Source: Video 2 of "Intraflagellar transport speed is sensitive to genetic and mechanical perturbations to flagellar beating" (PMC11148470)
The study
The authors use fast two-colour fluorescence microscopy to image IFT trains, protein complexes carried along the flagellum by motors, in live Leishmania mexicana promastigotes, which have one flagellum. They compare adhered, free and mutant flagella.

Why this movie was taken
It illustrates the analysis workflow on one example cell in medium, not stuck to the glass. Green is 3×mNG::IFT172 (IFT marker); magenta is SMP1::mCh (flagellar membrane marker). Widefield epifluorescence, 200 Hz (5 ms per frame); clock in ms. Top left: the cell, scale bar 5 µm. Below: the flagellum digitally straightened, cell body at left, as single frames and as a six-frame rolling average, then a time-compressed copy of the fluorescence kymograph. Centre: fluorescence kymograph, position across, time downwards. Right: tangent angle kymograph (cyan negative, yellow positive; flagellum angle relative to its base), with an enlarged section; time bar 500 ms. A white line moves down both kymographs to mark the current frame.

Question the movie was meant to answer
Can IFT be followed in a flagellum that is free to move, and what do its shape and IFT signal do over time?

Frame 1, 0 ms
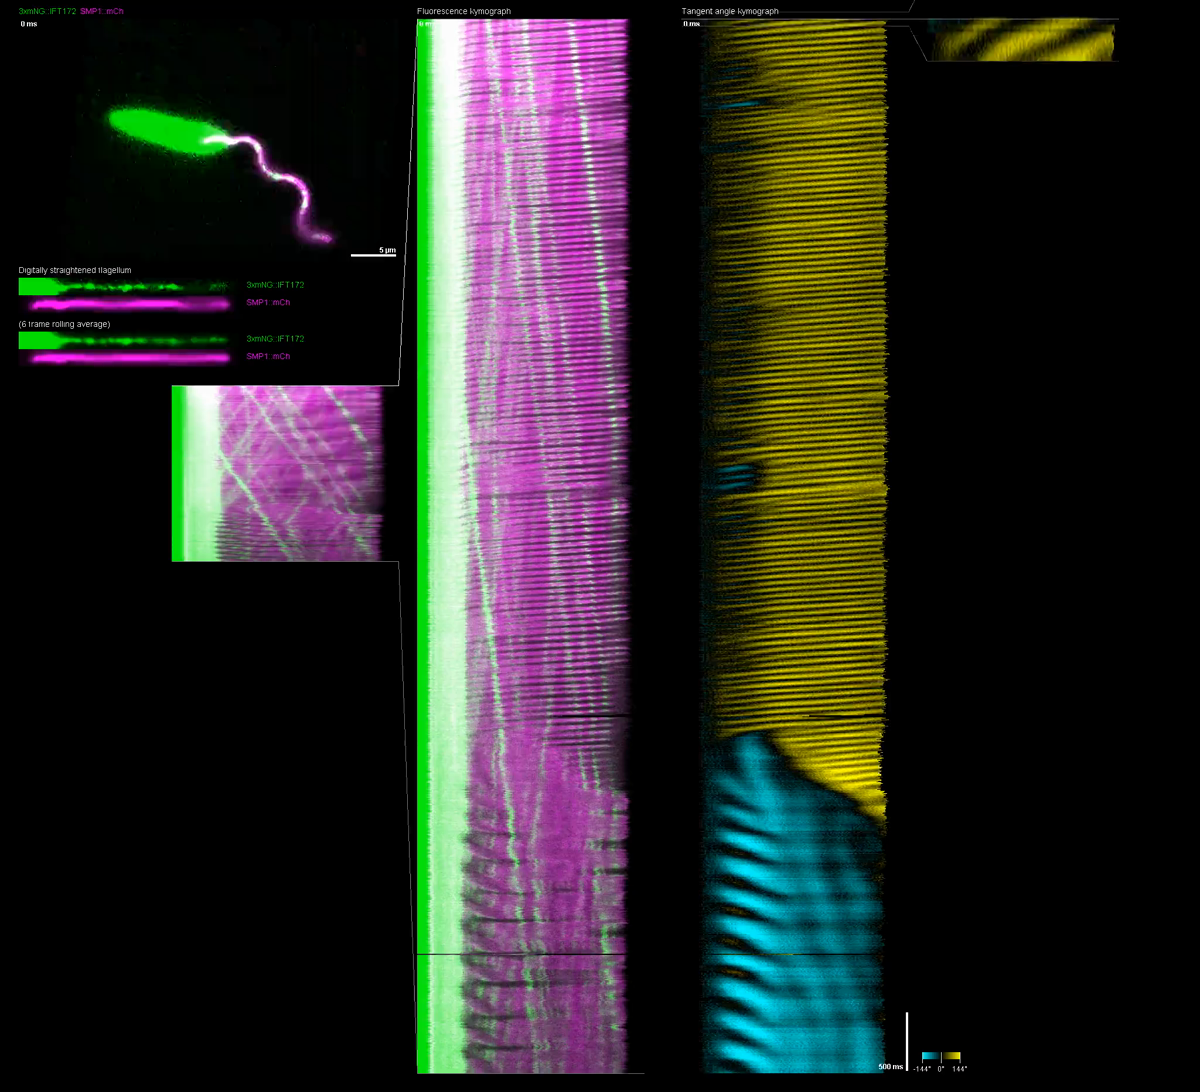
This *Leishmania* promastigote has one flagellum, whose 9+2 axoneme bends as dynein motors slide its microtubule doublets. Between the axoneme and the membrane, other motors haul IFT trains: in other flagella, kinesin-2 carries cargo to the tip and IFT dynein returns it. IFT172 belongs to the IFT-B complex, so its spots report trains, while SMP1 outlines the membrane. In known *Leishmania* swimming, symmetric tip-to-base waves pull the cell forward, flagellum first, and slower, asymmetric base-to-tip strokes reorient it. The experiment asks whether trains can be followed along a shaft that bends this fast.

At the start, the flagellum is beating, thrown into a series of alternating bends. Near time zero the angle stripes reach the tip before the base, so waves run tip to base, the forward-swimming mode. IFT172 fills the cell body as a large pool and forms discrete spots along the straightened shaft, so trains are already loaded. The dimmer distal SMP1 probably reflects that part leaving focus.

The kymographs display the whole recording in advance: oblique IFT172 tracks in both directions, many toward the tip at roughly 1–2 µm/s, and a change to slower, base-to-tip bending after about 6 s.

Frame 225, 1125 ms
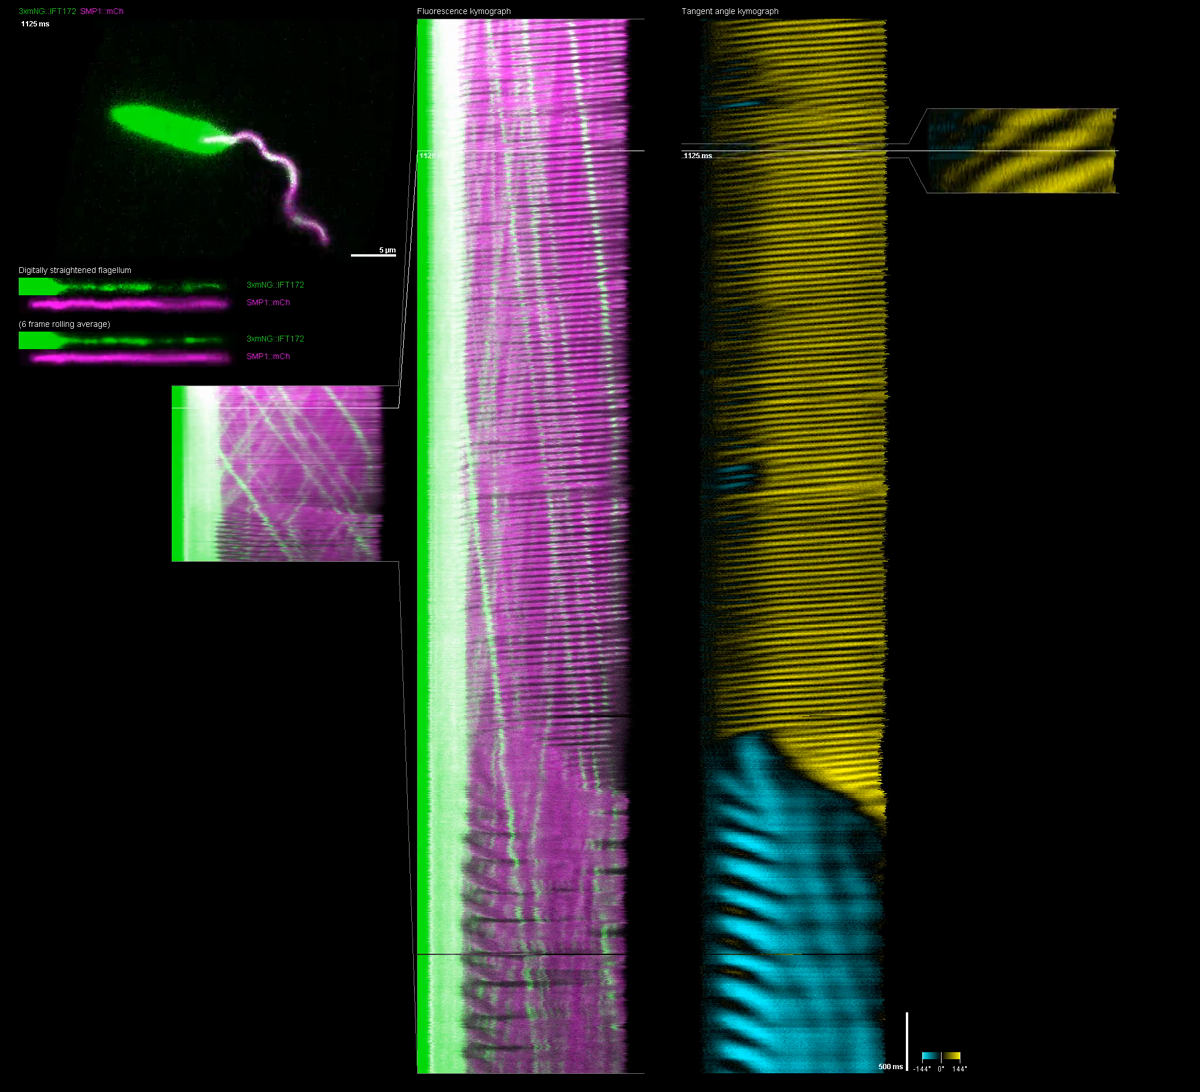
The flagellum keeps beating tip to base while IFT proceeds along it, so transport and bending run together on very different timescales. The angle stripes run at about 17 waves per second, and each wave travels at roughly 140 µm/s, taking slightly more than 0.1 s to cross the shaft. The most distal bright IFT172 track advances only about 1.8 µm in the whole interval, near 1.6 µm/s, roughly ninetyfold slower. That track continues through successive bends without an obvious stop, and fainter inbound tracks cross others, suggesting that the motors stay on their microtubules as the doublets slide.

The mostly positive angles show waves superimposed on a standing bend near the base, which holds the rest of the shaft to one side. Around 700–770 ms the proximal shaft briefly swings the opposite way, visible as a higher basal arch. Just then one tip-to-base wave stalls about halfway along, so the proximal shaft misses roughly one beat while the distal shaft keeps its rhythm; perhaps basal dynein activity was momentarily unbalanced. The view is aligned to the flagellar base, so its steady position says nothing about swimming.

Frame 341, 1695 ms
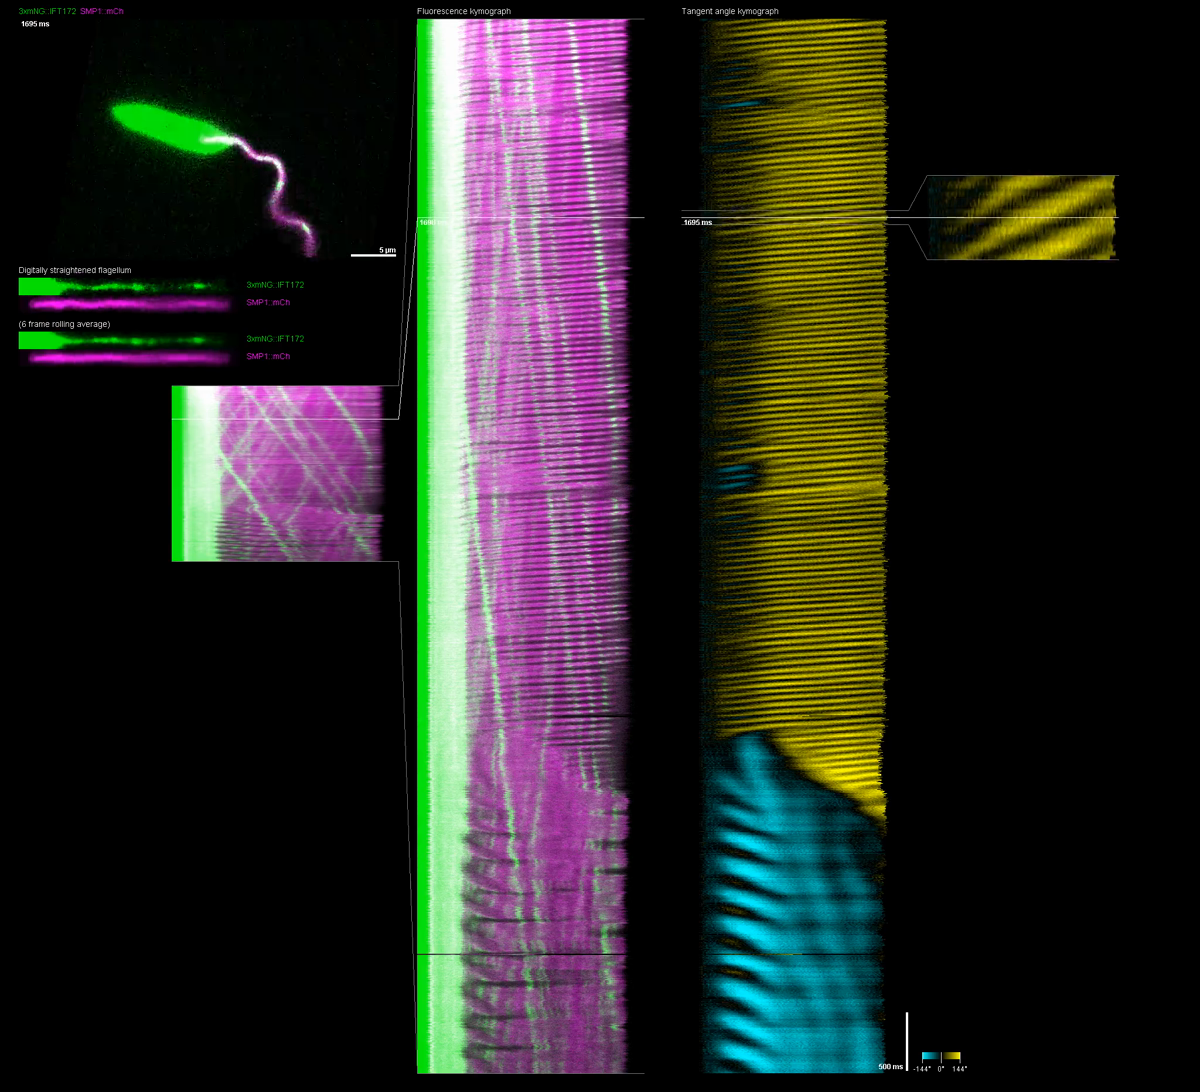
The flagellum holds its tip-to-base beat for about another 10 cycles, with no change in wave direction or rhythm, so the axoneme is in a stable oscillation while IFT continues inside it. The most distal bright IFT172 train moves only about 0.9 µm further tipward, near 1.6 µm/s. That is roughly 90 nm per beat, or about eleven steps if its kinesin takes the usual 8 nm stride.

This train climbs toward the tip while every bend sweeps the opposite way, which argues that its own motors carry it and the waves do not push it. IFT172 brightness flickers with each beat, but the track resumes on the same line, so the flicker probably reflects focus, not detachment.

A slight negative angle near the base at the start fades within about 100 ms, and the waves then ride on the same standing bend. This weak fluctuation leaves the beat intact, suggesting that basal curvature can vary somewhat independently of wave propagation.

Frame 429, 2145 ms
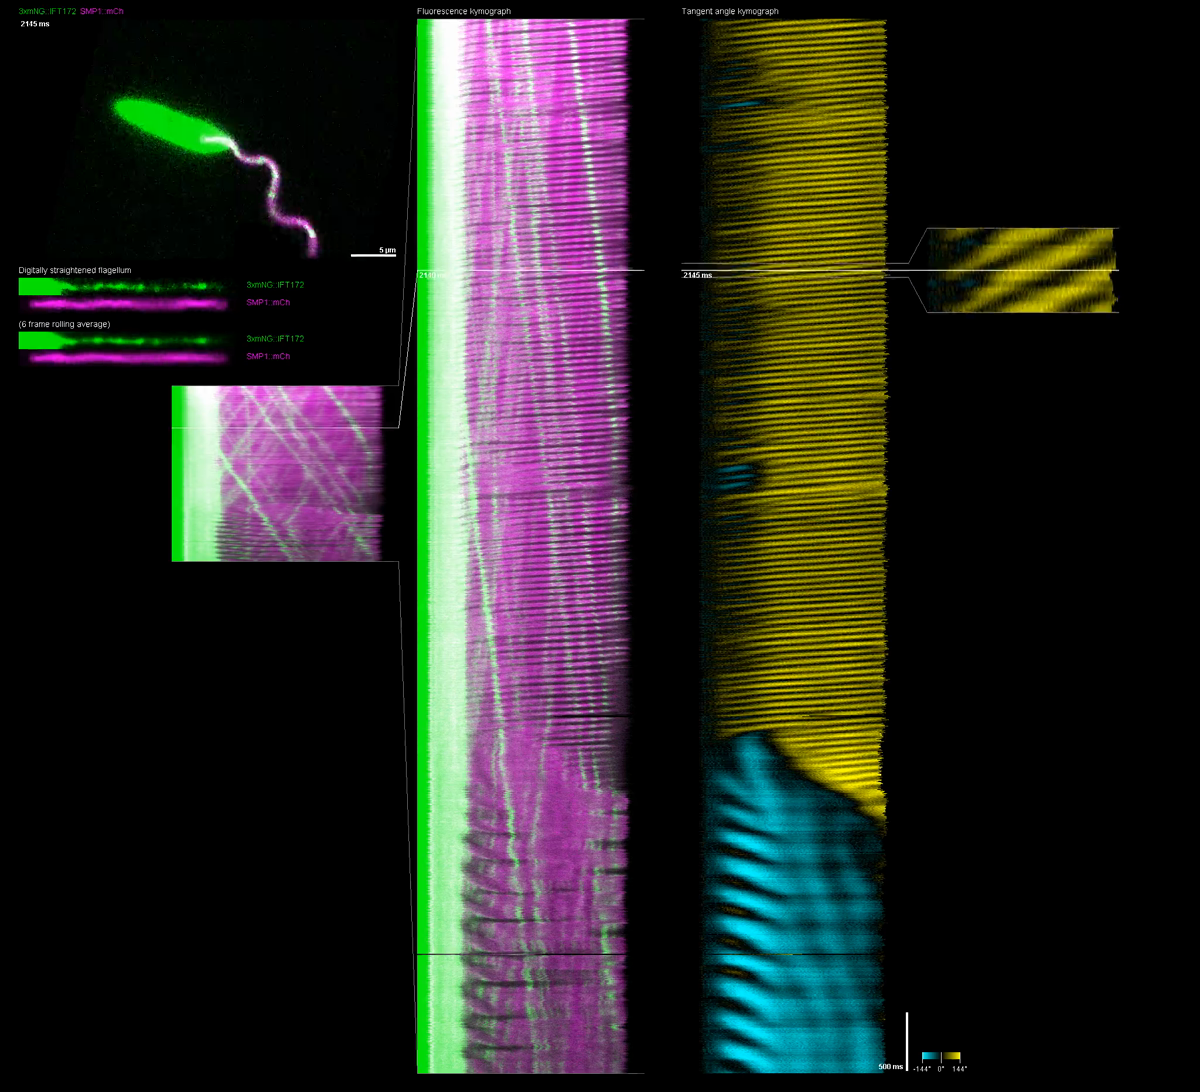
The flagellum keeps its tip-to-base beat for about eight more cycles with no clear change of state. More than one bend occupies the shaft at once, since the waves are some 9 µm long, so dynein activity must be switching in opposite senses at different points along the axoneme. The faint negative angles near the base toward the end barely exceed noise and do not disturb the waves.

Transport also continues: the most distal bright IFT172 train gains about 0.6 µm, near 1.4–1.5 µm/s, with fainter outbound trains behind it. No similarly bright train comes clear of the cell body in this interval, although the basal IFT172 pool stays large, so big trains do not appear with every beat. The first few micrometres of flagellum lie under that glow, so a train could already have set out there unseen. In *Chlamydomonas*, trains assemble and queue at the base before release [PMC5451262]; if that holds here, abundant IFT172 alone does not set when a train enters the shaft.

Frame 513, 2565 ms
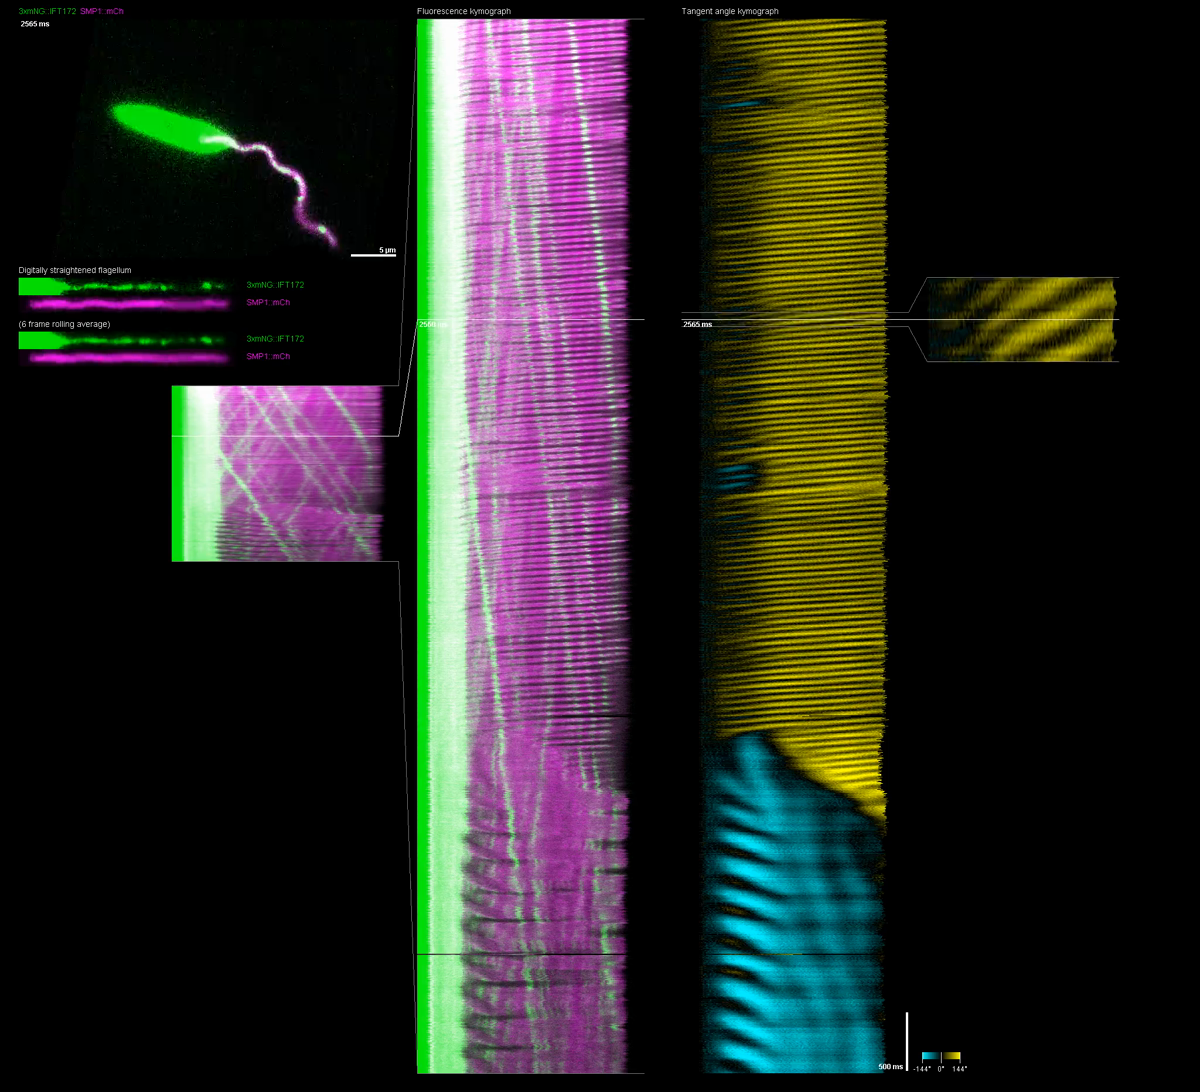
The axoneme stays in the same oscillation for about eight more beats, near 18 per second, and each bend still starts near the tip and runs to the base. The faint negative angles near the base come and go within a beat or two, so they do not mark a change of mode. Because angles are measured from the base, the weak signal there does not by itself show that proximal dyneins are idle.

The most distal bright IFT172 train gains about 0.5 µm and is now roughly 2.2 µm from the membrane's end. It has slowed from about 1.6 µm/s in the first two seconds to some 1.2–1.4 µm/s. SMP1 keeps the same straightened length, so a shrinking trace does not explain the slowing; out-of-plane bending still could, or its motors may be slowing as they near the axoneme's end. Its spot stays distinct where the SMP1 signal around it is dim, so focus has not hidden this train. No bright new train clears the basal glow, although fainter ones remain along the shaft.

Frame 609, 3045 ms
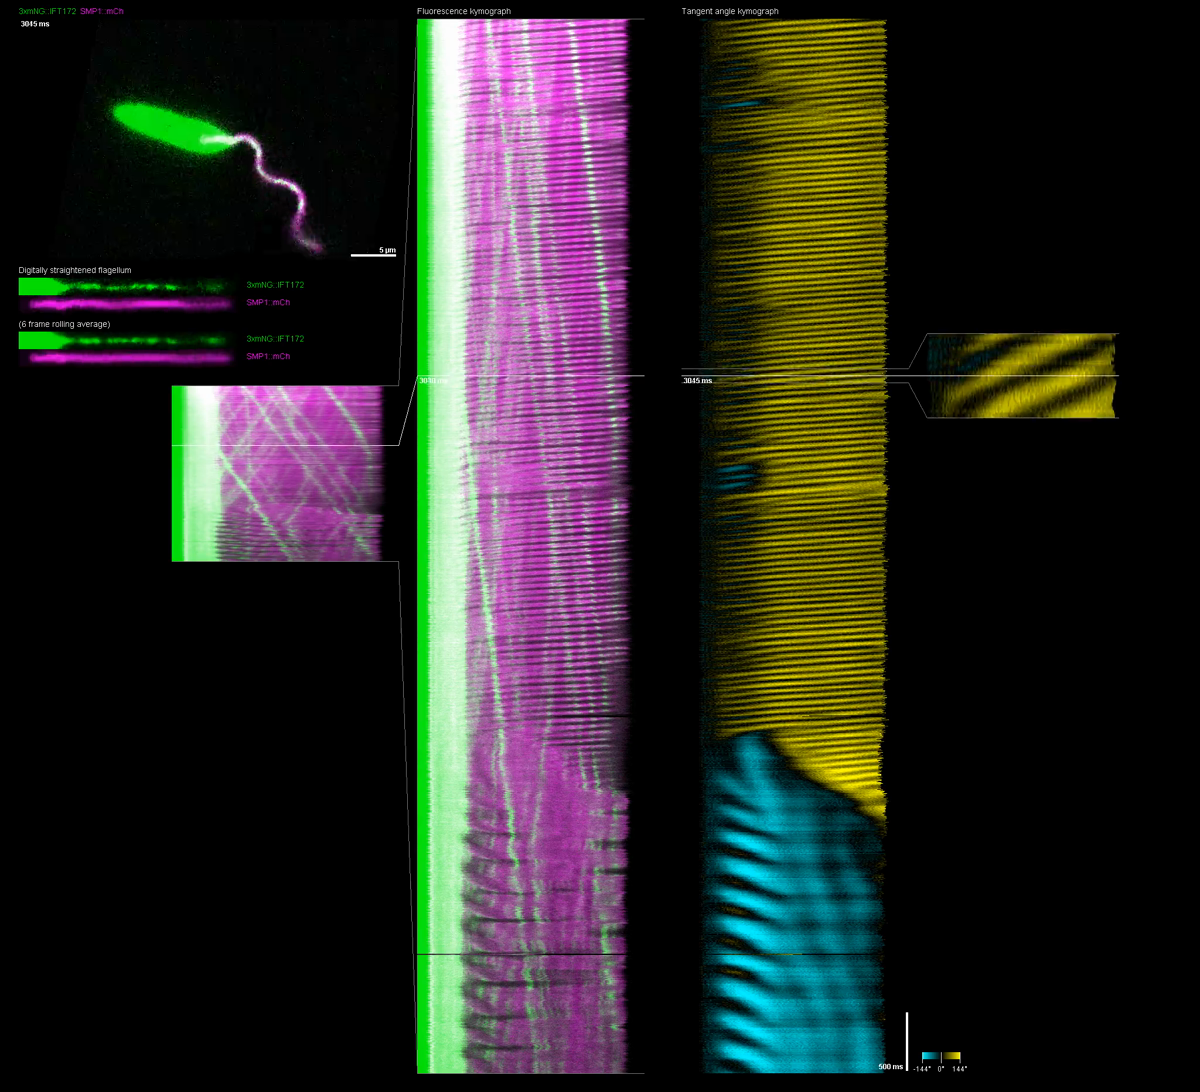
The axoneme makes about eight or nine more tip-to-base beats with no change of mode. The train nearest the tip keeps climbing but more slowly, gaining about 0.5–0.6 µm at roughly 1.1 µm/s to end about 1.7 µm from the membrane's end. Its IFT172 signal is weaker in the current frame, but the distal SMP1 is also dim and blurred. Defocus is therefore likelier than unloading, and the train has not visibly turned around.

At the base, no bright outbound track can yet be separated from the IFT172 pool. An inbound track nears the base in the same period, having moved at about 1.4 µm/s. In trypanosomes, photobleaching of the base fits a model in which returning IFT proteins mix with the basal pool and queue before re-entering [PMC4015504]. This pool may be recycled similarly, but the movie cannot show which molecules will form the next train.

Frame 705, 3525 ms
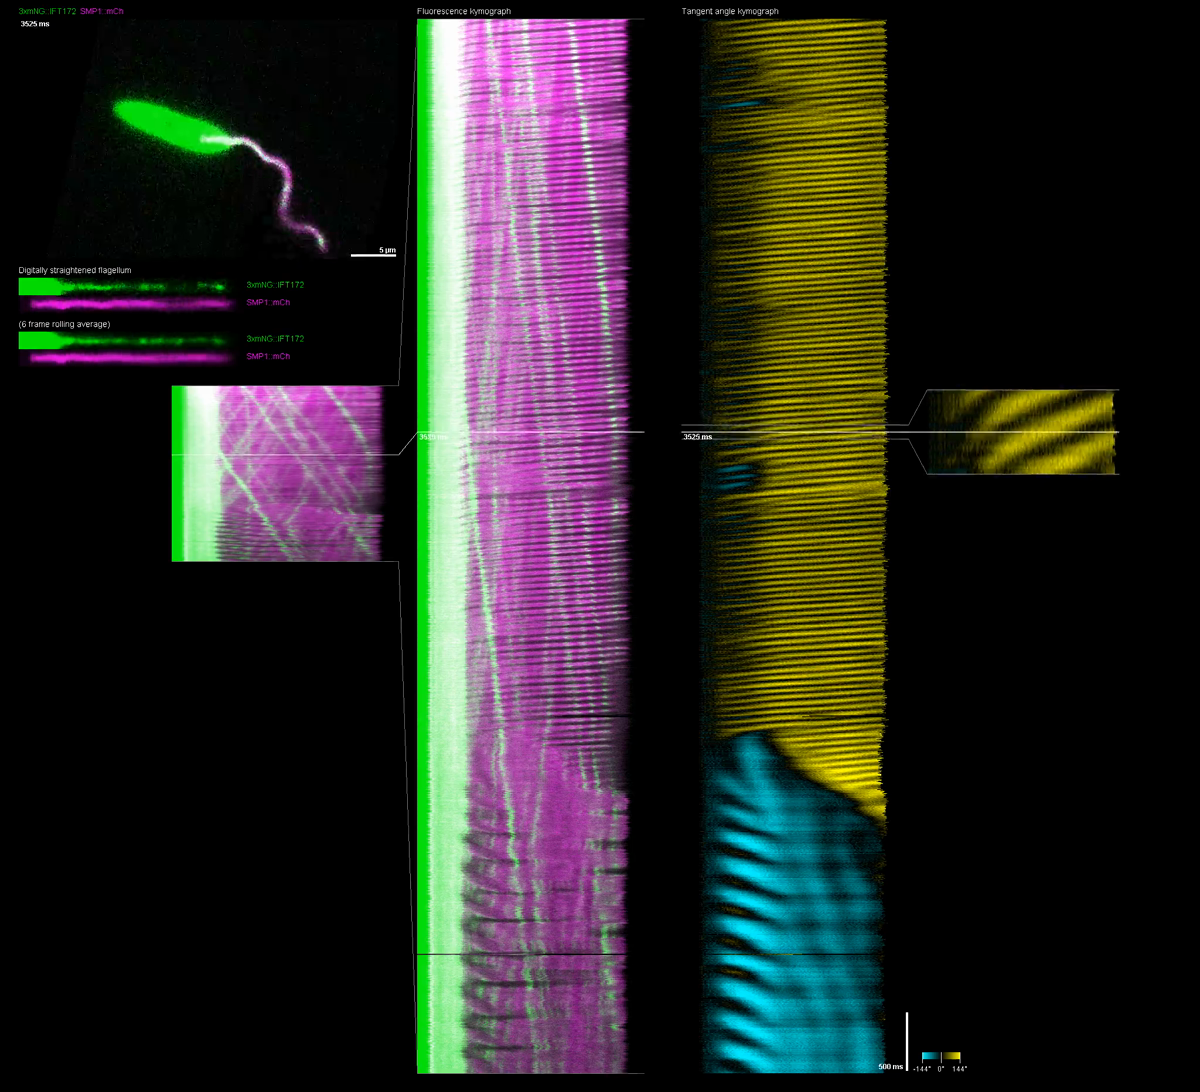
A bright outbound train comes clear of the cell body from about 3.3 s, while the flagellum makes another eight or nine tip-to-base beats with no change of mode. IFT172 brightens narrowly at the edge of the basal pool, the start of an oblique track running at about 1.3–1.4 µm/s. SMP1 extends more than 3 µm into the cell body, so the flagellum's first stretch, in its pocket, is hidden by the IFT172 glow there. Emergence is therefore not launch: at constant speed, this train would have left the base two to three seconds earlier.

Near the tip, the leading train gains about another 0.5 µm at roughly 1.1 µm/s and lies about 1.2 µm from the membrane's end. IFT172 spots there are distinct again after dimming, which supports defocus over unloading. It shows no clear turnaround yet, the step at which IFT trains are known to be rebuilt for dynein-driven return.

